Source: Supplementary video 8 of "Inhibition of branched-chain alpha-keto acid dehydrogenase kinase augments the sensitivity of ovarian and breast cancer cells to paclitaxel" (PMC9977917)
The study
The authors test how inhibiting BCKDK, a kinase that restrains breakdown of branched-chain amino acids, affects the response of cancer cell lines to paclitaxel, a drug that disrupts the mitotic spindle.

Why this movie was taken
It is one of a set of time-lapse examples of how individual cells behave under the drugs. It shows MDA-MB-468 human breast cancer cells, chosen because they are flat in interphase, so rounding is easy to see. They were treated with paclitaxel (9.5 nM) and the BCKDK inhibitor DCBC (100 µM); by the Methods, DCBC was given 48 h before paclitaxel. Single greyscale panel; no fluorescent marker is described. Images were collected every 17 min for 24 h; this clip has about 29 distinct frames and may be an excerpt. The supplement says 1 s of video is 8.5 min of real time, which does not clearly match the frame count. No clock or scale bar is visible.

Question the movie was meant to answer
How do the shape and number of individual cells change over time under the two drugs together?

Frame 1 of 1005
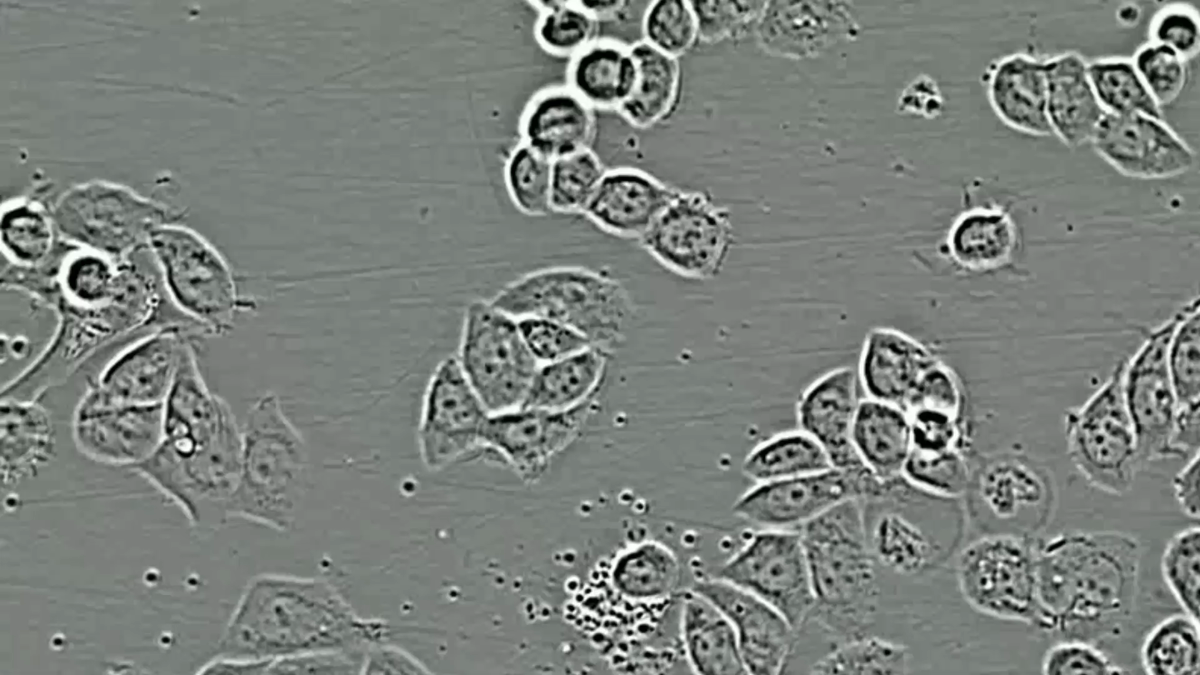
These MDA-MB-468 breast cancer cells grow as adherent islands, spread flat in interphase and pressed together along shared borders. To divide, a cell loosens its adhesions, stiffens its actin cortex and rounds up while microtubules build a spindle. The spindle checkpoint holds it there until every chromosome is attached, and then it splits and the daughters flatten again. Paclitaxel stabilises microtubules, so it can prolong this rounded stage or derail division, leading to death, multipolar division or exit without dividing. DCBC blocks BCKDK and so should release branched-chain amino acid breakdown. The experiment asks what cells do when they meet paclitaxel after that metabolic change.

Most cells here are still flat, with nuclei and dark nucleoli-like spots, so they are in interphase. Several are round and refractile, including a few in the upper chain and an isolated cell; one in the chain has a dark central band that could be a metaphase plate. Rounding alone cannot separate mitosis from early death or poor attachment. Some cells have already died or are dying: one has left a heap of vesicles, and two beside the right-hand cluster look like swollen, pale ghosts around shrunken granular remains, suggesting membrane failure. What caused these deaths cannot be told from one frame.

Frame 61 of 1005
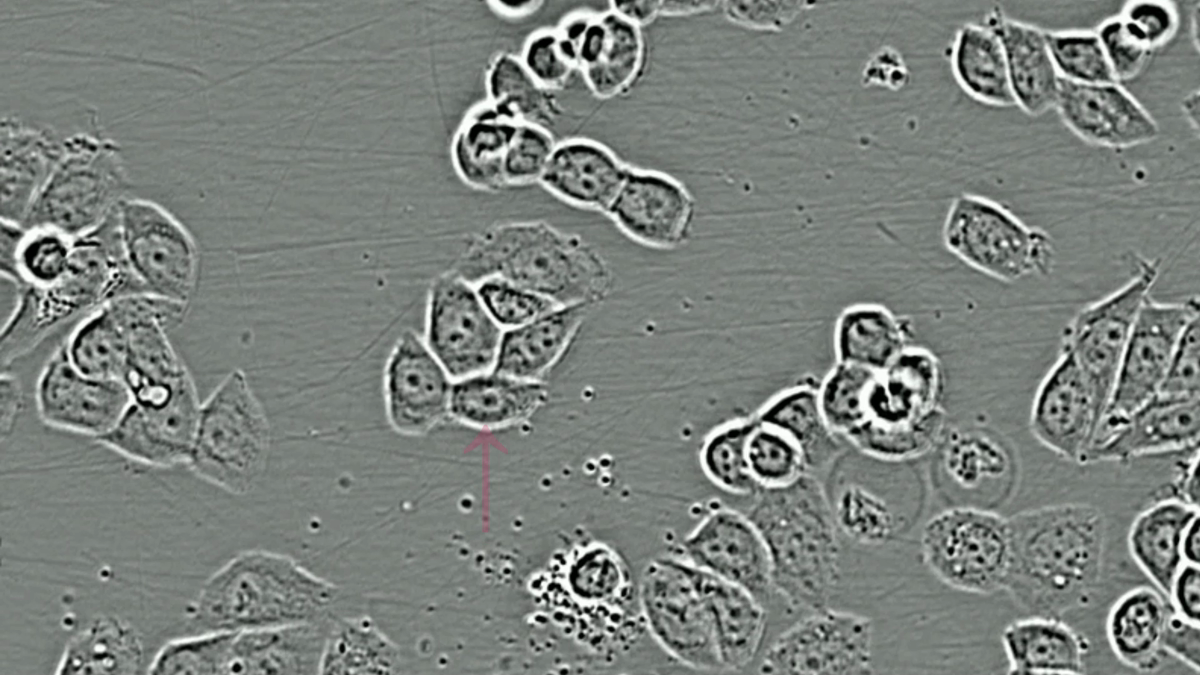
Two of the refractile cells in the upper chain have probably just divided. The one with the plate-like band has been replaced by a flatter, ragged-edged cell and a small round body lying on the cell below, and its round neighbour by two smaller dark cells squeezed together. Both changes fall within one imaging interval of about 17 min, the pace of anaphase and cleavage once the spindle checkpoint is satisfied, so paclitaxel has not blocked division here; overlap still makes the count provisional. The isolated round cell has flattened into one elongated cell with no sibling. It may have left mitosis without dividing, as can happen when arrested cells slip past the checkpoint, or it may have been a loosely attached interphase cell settling down.

Elsewhere cells have contracted: in the right-hand cluster, formerly spread neighbours are now compact and refractile, either entering mitosis or losing adhesion. In the central island, the authors' arrow ends just under the large upper-left cell, which is still flat with nucleoli, in interphase; the lowermost cell has drawn in its free edge. The two pale ghosts are essentially unchanged, as expected of dead remains.

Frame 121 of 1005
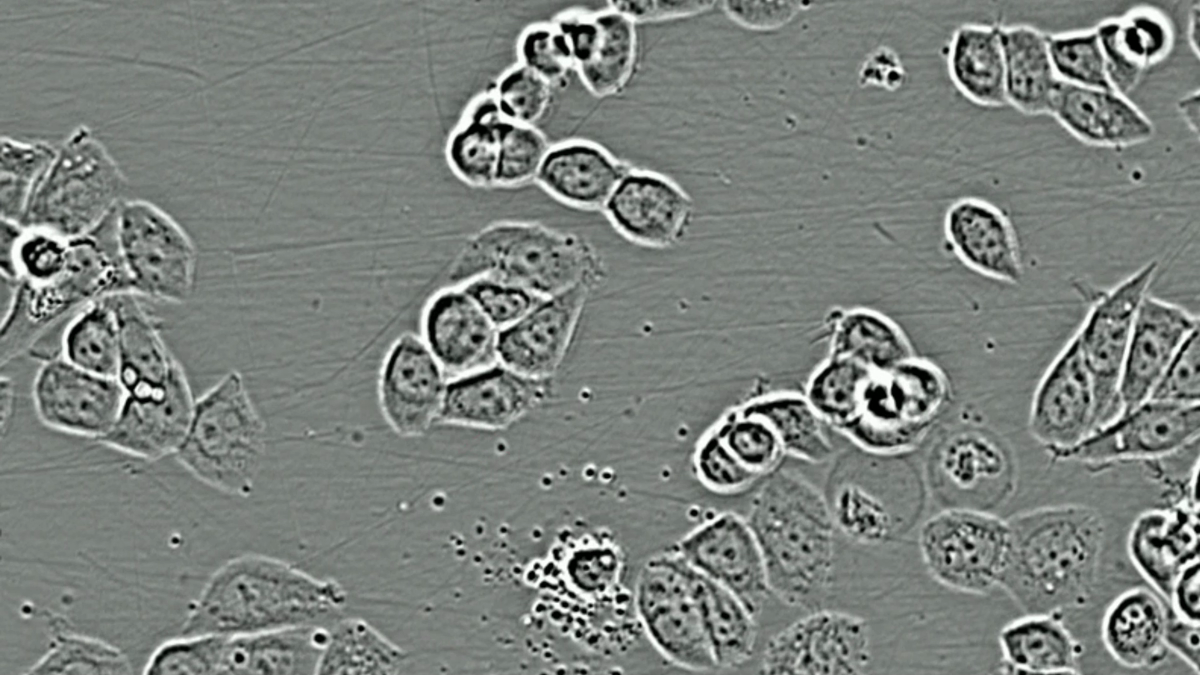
The marked upper-left cell of the central island has drawn its corners into a smooth, refractile curve. This may be early mitotic rounding, in which cells dismantle adhesions and tense the cortex, but it still has flat neighbours pressing on it and nucleolus-like spots, so it has not clearly entered mitosis. The lowermost cell stays spread with nucleoli, in interphase.

In the upper chain, the flatter, ragged cell has contracted into a small round cell, and a second small body is wedged between it and the pair below, as two daughters would be before they rebuild adhesions. In the right-hand cluster, the compact round cell at the lower left shows a nucleus-like ring with a central spot, which favours weak attachment or crowding over mitosis. The isolated cell has pulled in its ragged end and become lemon-shaped, so its cortex and adhesions remain active.

Around the vesicle heap, droplets now lie farther out as the remains of a dead cell disperse, but the round body among them keeps a rim and internal structure, so it need not belong to the corpse. The ghosts remain inert.

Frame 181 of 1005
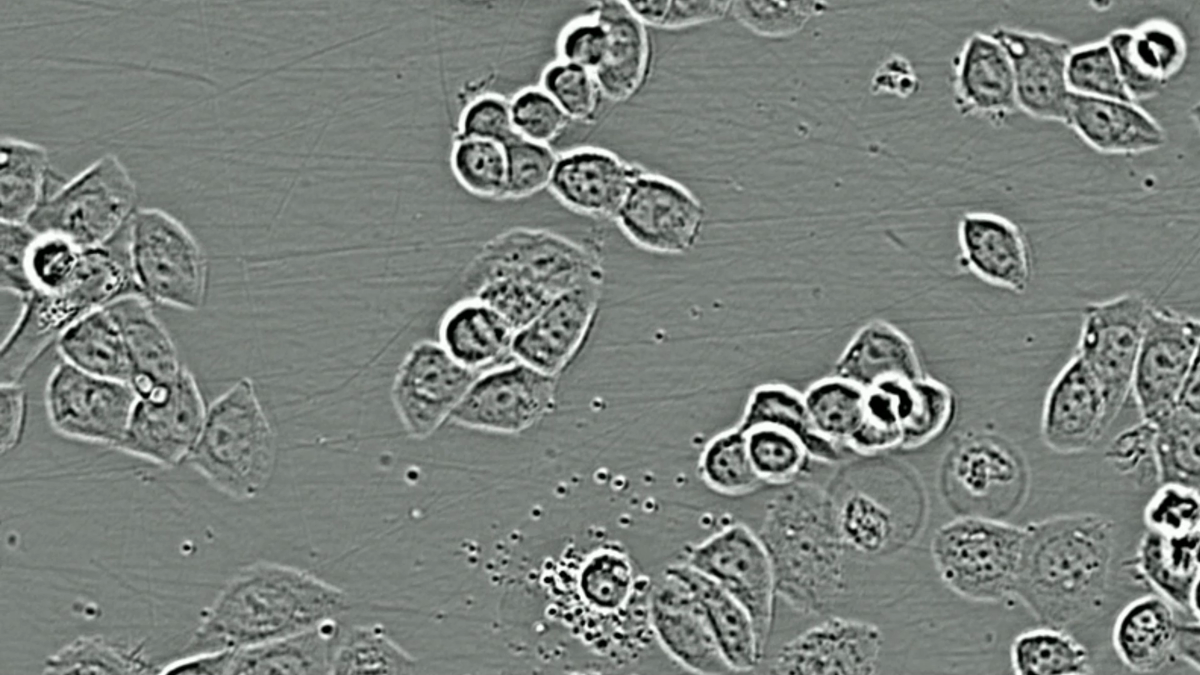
The marked cell of the central island has contracted further into a compact, strongly refractile ball, while its neighbours stay spread. This strengthens the case for mitotic rounding, in which cortical tension rises as adhesions are dismantled. Its nucleoli are no longer distinct and dark bars cross its interior, but no definite chromosome plate is resolvable, so the start of death or simple detachment remains possible. The upper chain now shows a row of four small cells where two refractile ones stood at the start, which supports two completed two-way divisions.

In the right-edge island, a pointed cell has withdrawn its tip and broadened, and the cell below has pulled in its long process to a ragged, branched margin. Such local retraction with the cell bodies still spread suggests adhesion turnover rather than division. At that same edge, a very refractile ball with dark clumps is now exposed; it could be mitotic or dying.

In the vesicle heap, the round body stands out with a smooth rim and internal structure, so it is probably an intact cell lying among another cell's debris. The ghosts remain inert.

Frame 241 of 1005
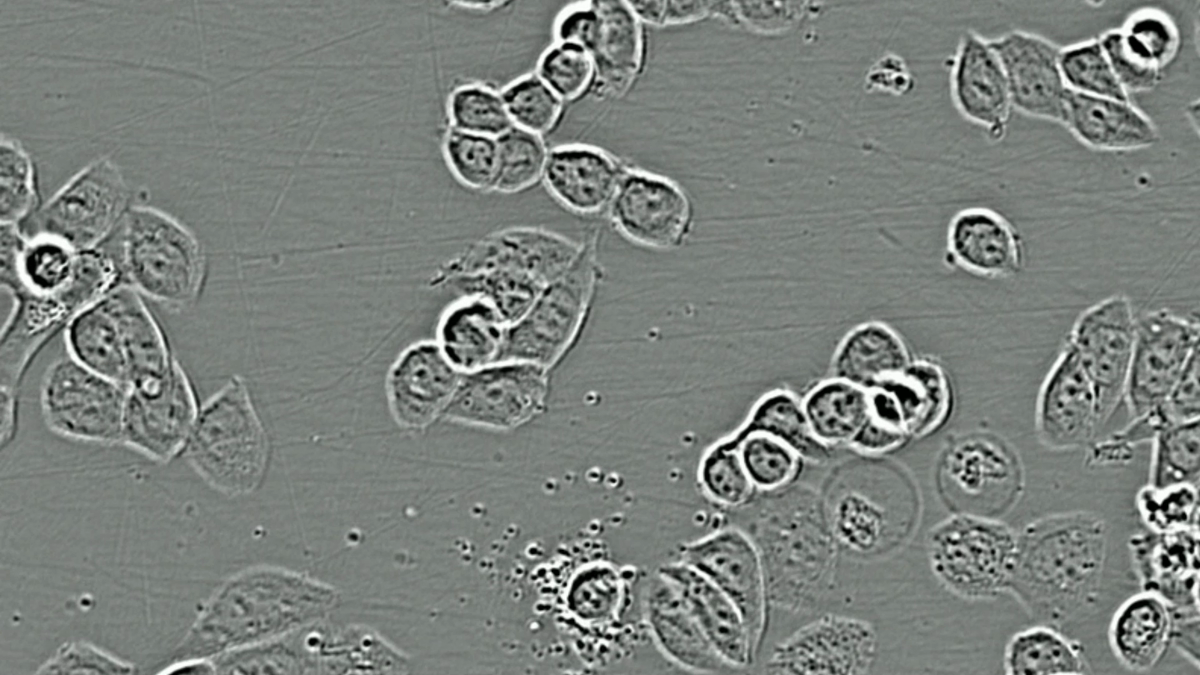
Several cells are reducing their spread area while keeping interphase-like interiors, so much of the rounding here looks like altered adhesion or cortical tension rather than mitosis. In the right-hand cluster, the top cell has drawn its broad, angular base into a smooth dome. The folded, refractile cell below has opened out, exposing nucleolus-like spots, and its compact neighbours show them too. Nucleoli normally disassemble in mitosis, so these cells are probably not arrested there. The isolated lemon-shaped cell has rounded further.

The central island's compact cell remains round with dark internal clumps. That fits a mitotic hold, but no plate or cleavage is visible, so early death remains possible. The cell above it has extended a ragged process.

At the right edge, the refractile ball has become irregular and lumpy, and the cell below it coarsely clumped. This favours blebbing and death over mitosis, by an undetermined route. The round body in the vesicle heap persists with nucleolus-like spots, supporting an intact cell. I see no clear division.

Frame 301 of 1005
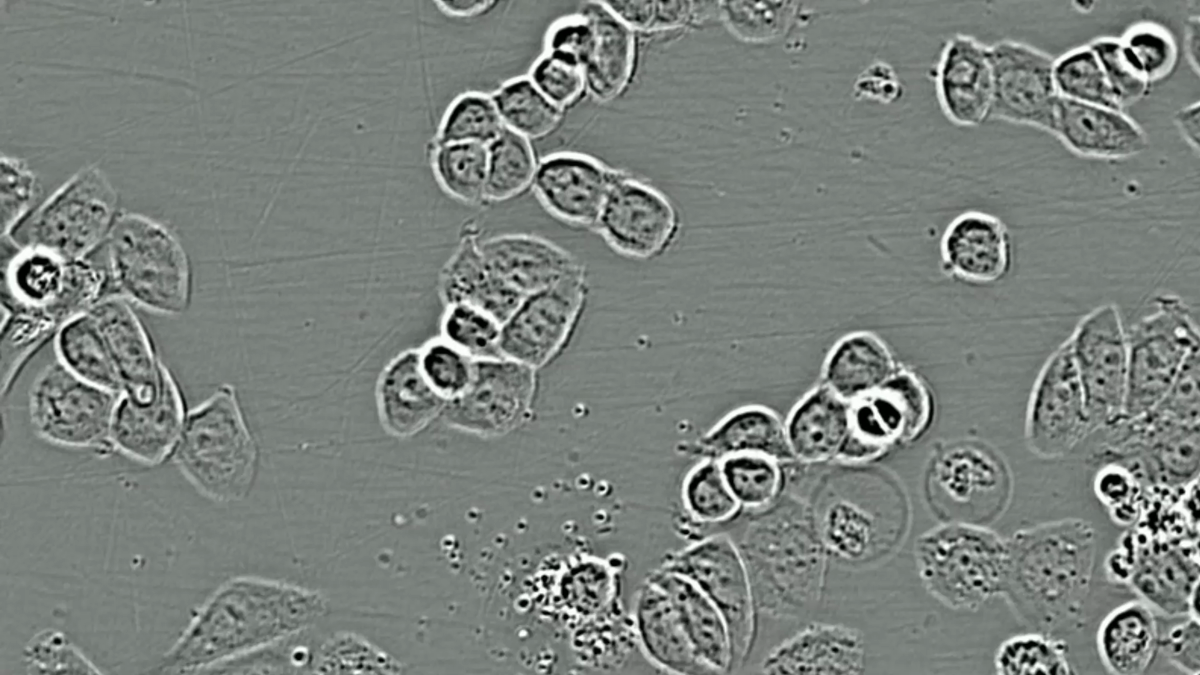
The marked cell of the central island has divided: where one round cell sat, two smaller, dark, refractile cells now lie end to end, and with the surrounding spread neighbours still accounted for the island has gone from six cells to seven. This resolves its rounding as mitosis. The compact stage lasted only two or three images, roughly 35 to 50 min, so this cell satisfied its spindle checkpoint without a long arrest and completed cleavage under both drugs. Two daughters suggest a bipolar split, but chromosome segregation is not resolvable; in other breast cancer work, cells in low paclitaxel did not arrest but divided on spindles that were at least briefly multipolar, often missegregating chromosomes (PMC10602348).

In the right-hand cluster, a refractile round unit is split by a sharp bright line. It may be dividing, but a similar line was already present. The cell to its lower left has spread into a dome.

At the right edge, the lumpy dying cell has broken into vesicles, consistent with apoptotic-like fragmentation. The body in the vesicle heap looks more textured with a less even rim, but it is still whole.

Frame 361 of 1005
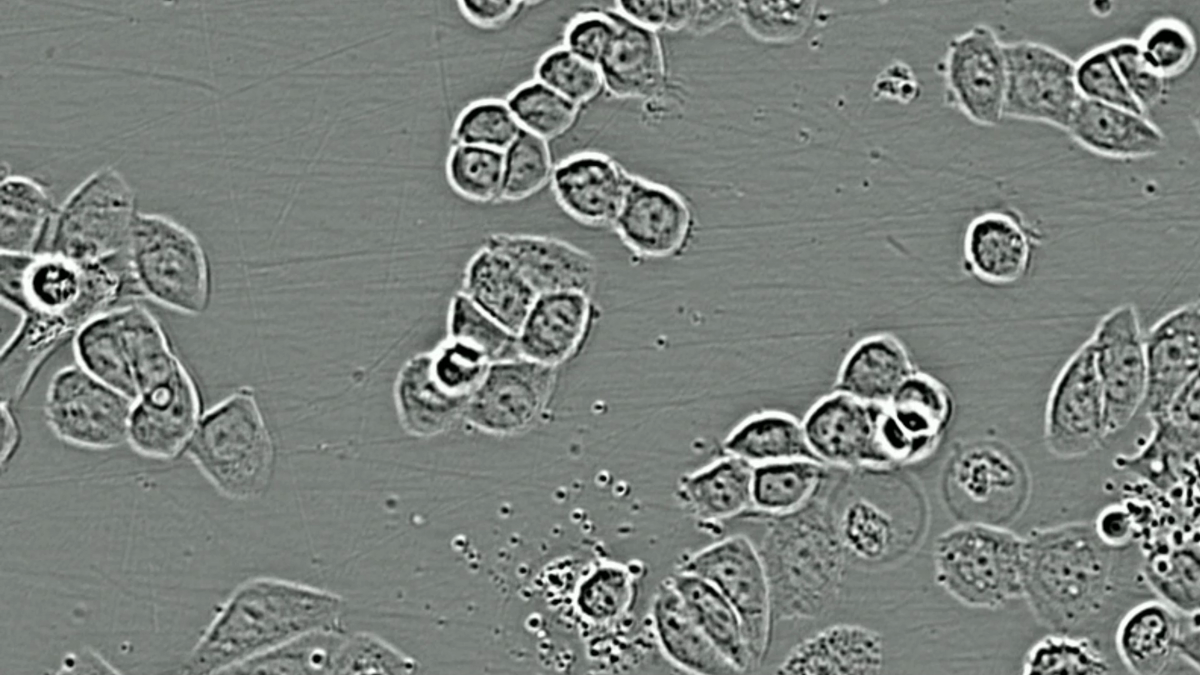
The two daughters in the central island are leaving mitosis at different rates. The upper one has flattened into an angular cell wedged between its neighbours, as a daughter does when it rebuilds adhesions. The lower one remains round and has become more refractile, with a dark band inside. Unequal chromosome inheritance could explain one faltering, but so could ordinary differences in how soon each finds room to re-attach beside its neighbours.

In the right-hand cluster, the refractile unit has reoriented into at least two dark bodies with bright borders between them, either completing a division or sliding over one another; overlap hides which. The two compact cells at the cluster's lower left have spread, which supports reversible adhesion changes rather than arrest.

At the right edge, apoptotic-like fragments are scattering, and the living margin beside them has pulled back. In the vesicle heap, the body has regained a smooth rim, which fits a living cell lying among debris.

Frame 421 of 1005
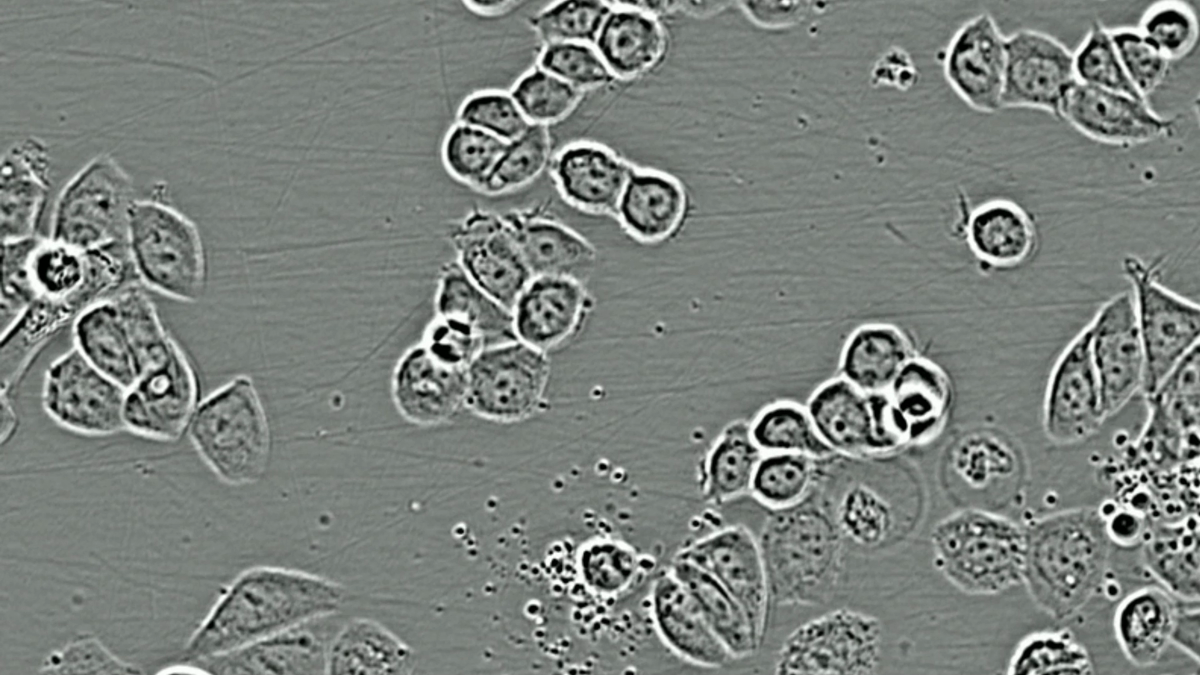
The lower daughter in the central island has not yet re-attached. Its dark band has broken into several clumps inside a smaller, lumpy, refractile body, while its sister stays flattened. Such a surface could mean cortical blebbing, which cells commonly show as they leave mitosis, or the condensation and blebbing of a dying daughter after a faulty division; one image cannot separate them.

In the right-hand cluster, the lower-left cells that had spread have contracted again: two are compact and bright-rimmed, and the outermost has pulled in its side. All three keep nucleolus-like spots, so this is interphase contraction, probably from shifting adhesion and actomyosin tension, and confirms that rounding here is reversible. The refractile unit beside them still holds several dark bodies, with no flattened daughters.

Adhesion keeps turning over elsewhere: the central island's top cells have ragged, retracting margins, while a right-edge cell has extended a pointed process. The body in the vesicle heap keeps its rim.

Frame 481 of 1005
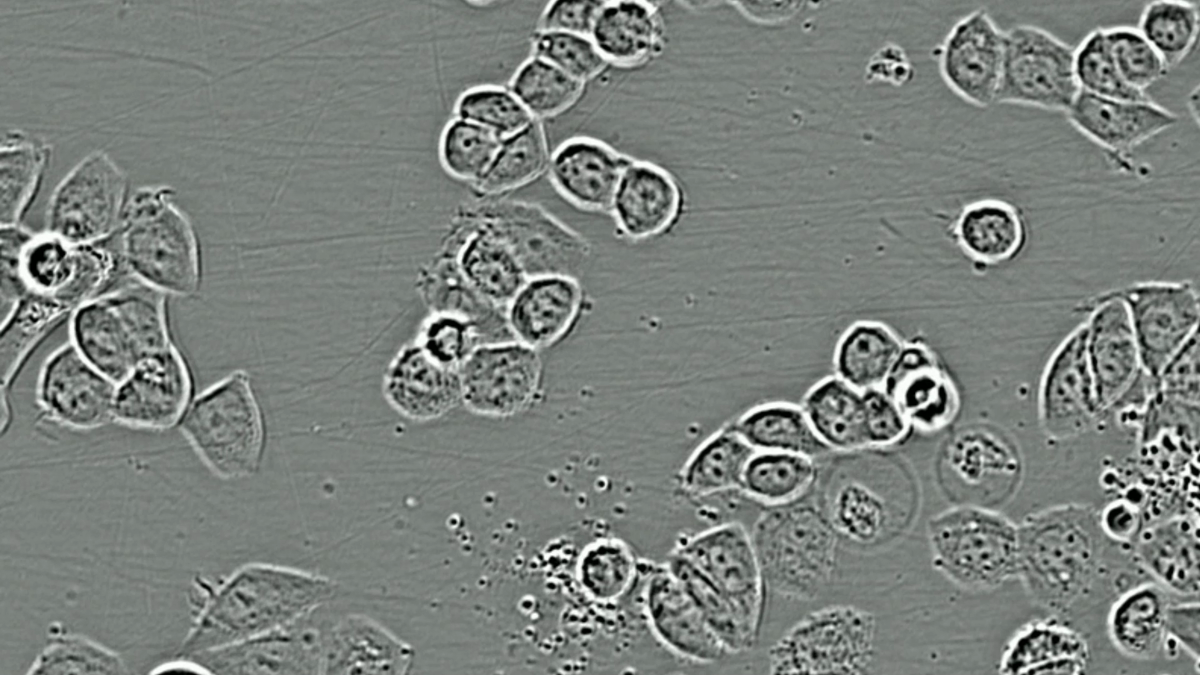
A long-rounded cell at the edge of the upper-right group has left the rounded state: the refractile ball present there since the start has become a flatter, thinly outlined cell with nucleolus-like spots. It had been round for about 2 h, no second cell appears beside it, and the group still shows six cells, so it may have slipped out of mitosis undivided, although a loosely attached interphase cell settling down would look similar.

The tangled refractile unit in the right-hand cluster has partly sorted itself out. A small, flatter cell with nucleolus-like spots now sits against its left-hand neighbour, a thin cell is squeezed above, and one very refractile ball with ring-like dark contents remains at the edge. The small cell is probably a neighbour uncovered as the ball shifted, and I saw no completed cleavage.

Elsewhere, spread cells are rebuilding adhesions. The three lower-left cells of this cluster have flattened again, the central island's ragged top cells have pushed out a broad, thin sheet, probably actin-driven, and the right-edge cell has exchanged its pointed process for a smooth, wide margin. The central island's lower daughter has not fragmented: its clumps now look like one compact dark body. The ghosts are unchanged.

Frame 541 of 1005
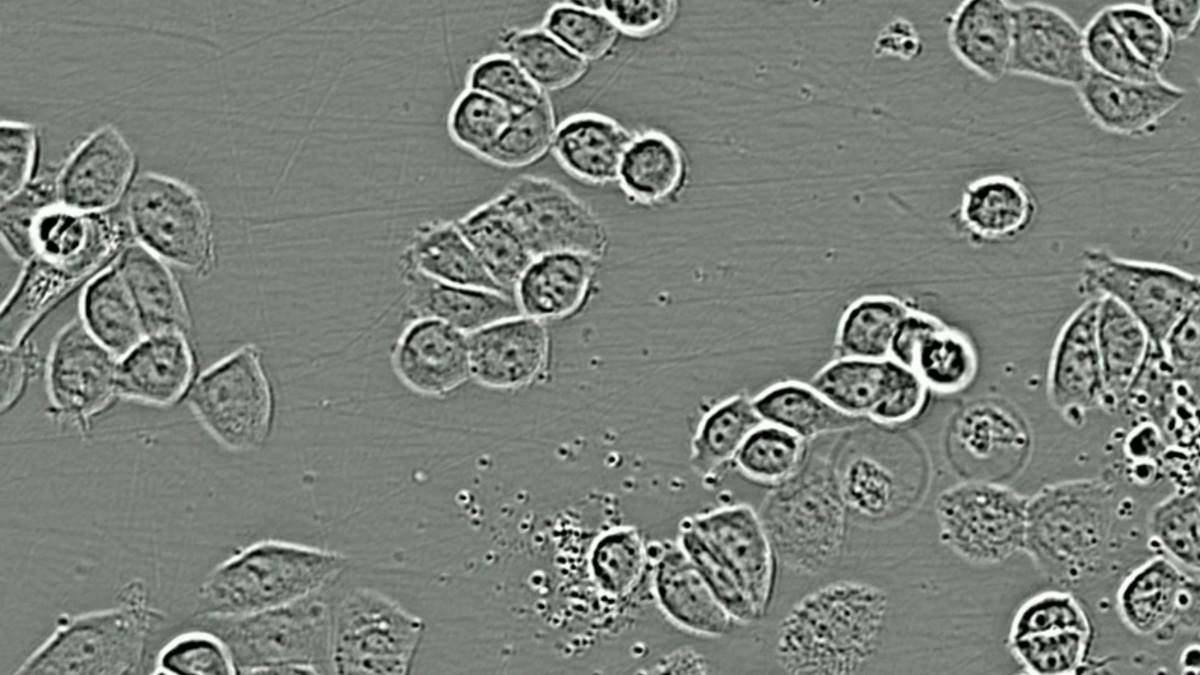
The lower daughter in the central island has now re-spread. Where it sat as a compact, dark-centred ball, a flat, elongated cell fills the space between its neighbours, as expected when a living cell rebuilds adhesions after mitosis. Both products of the earlier division have therefore flattened, the lower about 50 min after its sister, and the island still holds seven cells. Whether their chromosomes were shared equally cannot be seen.

The body in the vesicle heap has become angular and tapered, which favours a living cell attaching among debris.

In the right-hand cluster, the small, flatter cell has curved into a dome with its neighbour. The refractile ball persists with clumped contents around a bright centre, without cleavage or fragmentation, so prolonged mitosis and slow death both remain possible. At the lower right, a rounded unit shows two halves across a straight border, perhaps a recent pair, but a line was already there.

